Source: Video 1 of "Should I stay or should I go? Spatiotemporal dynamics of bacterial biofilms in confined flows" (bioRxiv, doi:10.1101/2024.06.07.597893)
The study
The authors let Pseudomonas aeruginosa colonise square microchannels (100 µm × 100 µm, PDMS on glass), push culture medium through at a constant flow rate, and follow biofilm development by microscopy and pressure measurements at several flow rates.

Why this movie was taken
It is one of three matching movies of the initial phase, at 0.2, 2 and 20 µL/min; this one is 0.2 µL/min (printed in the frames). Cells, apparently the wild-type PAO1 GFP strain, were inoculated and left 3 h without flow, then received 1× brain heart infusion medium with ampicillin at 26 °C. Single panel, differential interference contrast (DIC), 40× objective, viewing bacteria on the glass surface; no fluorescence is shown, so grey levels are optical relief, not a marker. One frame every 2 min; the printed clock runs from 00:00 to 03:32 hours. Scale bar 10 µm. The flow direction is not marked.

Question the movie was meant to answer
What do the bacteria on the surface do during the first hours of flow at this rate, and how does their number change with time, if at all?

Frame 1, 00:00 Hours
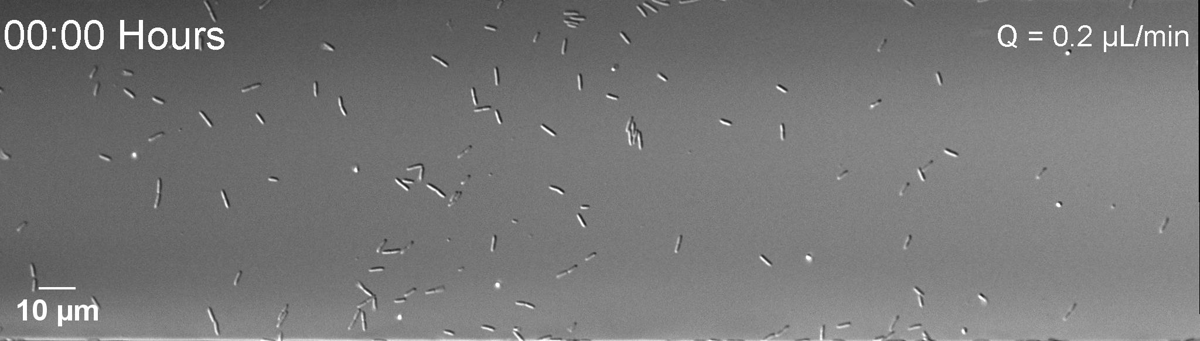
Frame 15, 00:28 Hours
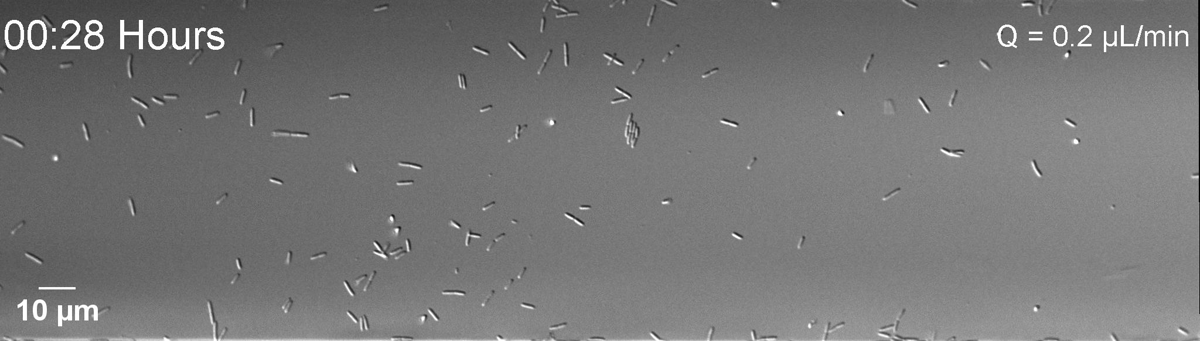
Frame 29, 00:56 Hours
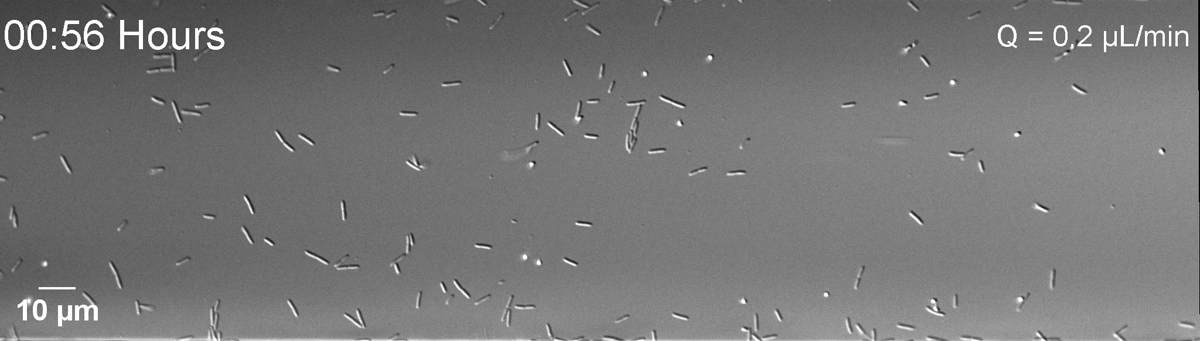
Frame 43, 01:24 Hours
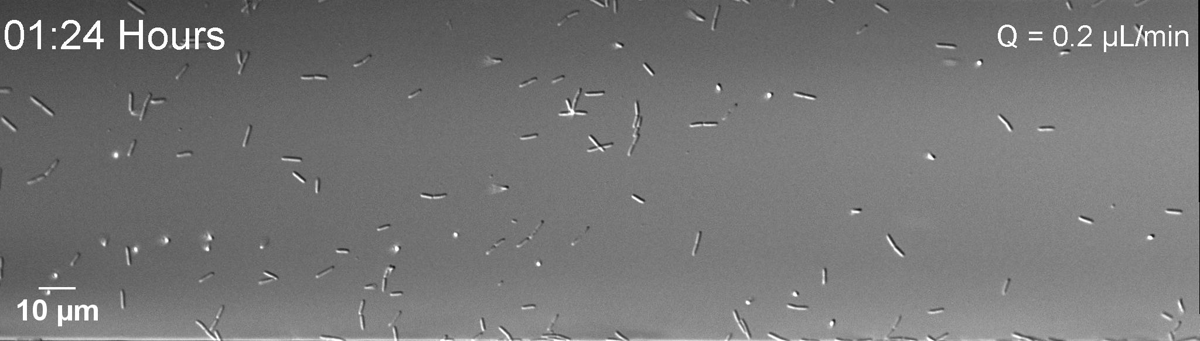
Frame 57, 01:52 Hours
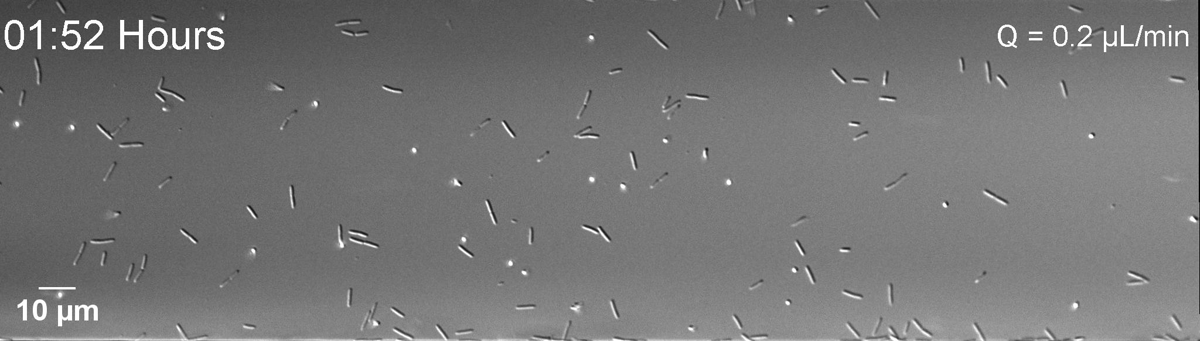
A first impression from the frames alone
The weakest flow goes with the poorest retention. Seen: rods rise from roughly 125 to 215 with no lasting dense group. From the summary, cell-covered area grows about 2.1-fold here against about 4-fold at 2 and 3-fold at 20 µL/min; those movies are not shown again here. If shear only removed cells, the weakest flow should keep the most. Inference: flow may strengthen adhesion, suppress upright posture, supply more oxygen or nutrient, or wash out a dispersal signal; the best retention at the middle rate would fit two opposing effects. One channel per rate means inoculum differences could explain it.

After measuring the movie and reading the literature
Slowest flow gains the fewest surface bacteria
Bacteria build up on the glass about half as fast in the gentlest flow, as the paper already plots; in one film per flow rate, flat separate cells lengthen only slightly slower there, so net loss from the surface is a likely but not directly seen main cause.

What could not be done comes first: no bacterium was followed from attachment to departure, and counting vanishing rods failed as a measure of detachment. Its forward-minus-backward excess was large at 0.2 µL/min but near zero, or negative early on, at 20. Departure is therefore inferred.

The observation itself is sound. Cell-covered area grew 2.1-fold at 0.2 µL/min, 6.5-fold at 2 and 4.6-fold at 20, one movie each. The order held under other thresholds and a larger region, and 0.2 was slowest in each third of the movie. The weakest flow gained least.

It is not new. The source paper counts cells at four positions in each of two channels per rate and gives apparent doubling times of 198, 96 and 117 minutes; the slowest flow differs from both others, which do not differ from each other. That weakens the idea of two opposing effects with a best middle rate. Starting density alone is a poor explanation, because the 0.2 and 20 curves begin together and then part, but two channels remain few. The pressure records of Fig. 3 are too insensitive in the first hours to help.

'Retention' is an interpretation, which the paper leaves open between division, attachment and detachment. Isolated flat rods lengthened at 0.875 per hour at 0.2 (193 tracks), 0.956 at 2 (340) and 0.922 at 20 (344). Growth at 0.2 was thus 91% [84-99] of that at 2, a small real deficit, and 95% [87-102] of that at 20, not distinguishable. Net gain was only 41% and 49%. The growth difference covers about a fifth to a third of the gap, perhaps half at the limit of the interval; the rest is most simply net loss from the glass. More arrivals at faster flow, or non-growing upright cells at 0.2, would also fit.

Bright spots, probably cells standing on end, are much commoner at 0.2: 1344 flagged objects against 168 and 67. A sample of 48 from each, judged by eye, showed about 40 true spots at 0.2, 18 at 2 and one or two at 20. Whether these cells are the leavers is untested.

The likely biology is known: low shear lets pili tilt P. aeruginosa off the surface, while stronger shear presses cells down and restrains flagella. E. coli shows the opposite population trend. The movies cannot separate shear from signal washout.

Verdict: observation confirmed and already published by the authors; retention reading partly supported, with greater net loss at 0.2 as main cause at about 0.6. What is left as new is the elongation comparison, in three movies. The useful next step is to score division and departure lineage by lineage in the authors' eight fields per rate, with faster frames.

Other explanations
1. Slower growth at 0.2 (nutrient, oxygen, temperature): real but partial against 2 (ratio 0.91 [0.84-0.99]), not shown against 20 (0.95 [0.87-1.02]). As main cause 0.12. The paper argues against nutrient limitation at or above 0.2.
2. Non-growing upright or motile subpopulation at 0.2, whose length was not measurable: not excluded; slow flat rods are few but relatively commoner (4 of 79 against 2 of 149 and 3 of 156). 0.13.
3. Channel difference: two channels per rate, with positions counted as replicates. Starting density alone is a poor explanation, since Fig. 4e starts near 130 cells at both 0.2 and 20 and the curves then part. 0.15 (overlaps others).
4. More arrival at 2 and 20 rather than more loss at 0.2: a balance cannot tell them apart. Backward appearance of isolated rods was 8.6%, 5.4% and 8.9% per 2 min at 28 px, so no clear excess, but crawling blurs it. 0.1.
5. Area artefact from upright cells: too small, and the paper's cell counts agree. 0.03.
6. Two opposing effects making the middle rate best: not needed; 2 and 20 do not differ significantly in Fig. 4f.
7. Washout of a dispersal signal: untested; shear and washout vary together here.

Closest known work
Nearest for the observation: the source preprint 10.1101/2024.06.07.597893 (opened) has the same lag with more replicates, cause left open. What is left as new is only the comparison of single-rod elongation with net gain, in one movie per rate.
Nearest for the mechanism: PMC12802323, Palalay & Sanfilippo 2025 (opened): P. aeruginosa; flow bends upstream flagella and restricts departure; recounts earlier work that low shear permits pilus-driven tilting and departure. Same direction; differs in newly arrived cells, mainly at 800 per s, no population doubling.
PMC11263347, Hubert et al. 2024 (opened, passages): same accounting of division and detachment, in E. coli; opposite trend with shear.
PMC7042694, Lee et al. 2020 (opened, passages): divide-detach model of PAO1 and PA14 lineages; not a flow-rate series in the passages read.
PMC13059767, 2026 (opened, passages): flow promotes growth of P. aeruginosa by replenishing scarce nutrients; here the medium is rich.
PMC12285247 (abstract only): shear stress, motility and orientation alter attachment.
PMC3021681, Lecuyer 2011 (title only, not openable): shear stress increases residence time of P. aeruginosa.

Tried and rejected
Component counts as cell number: touching cells merge at 2 and 20. Loose bright-peak count: picked up ordinary rod edges. Compact-bright test: kept as a contrast only, since a sample montage shows nearly all flagged objects at 20 and more than half at 2 are short flat rods. Vanishing isolated rods as a departure rate: rejected; 1.4-6.9 per hour, and its forward-backward excess disagrees with the balance at 2 and 20. My earlier 'at most 8% slower growth' was too narrow and is withdrawn. The halo correction changes absolute rates (0.70-1.00 per hour at 0.2) but not the ranking. Upright cells' growth and lineage-level departure could not be measured at one frame per 2 min.

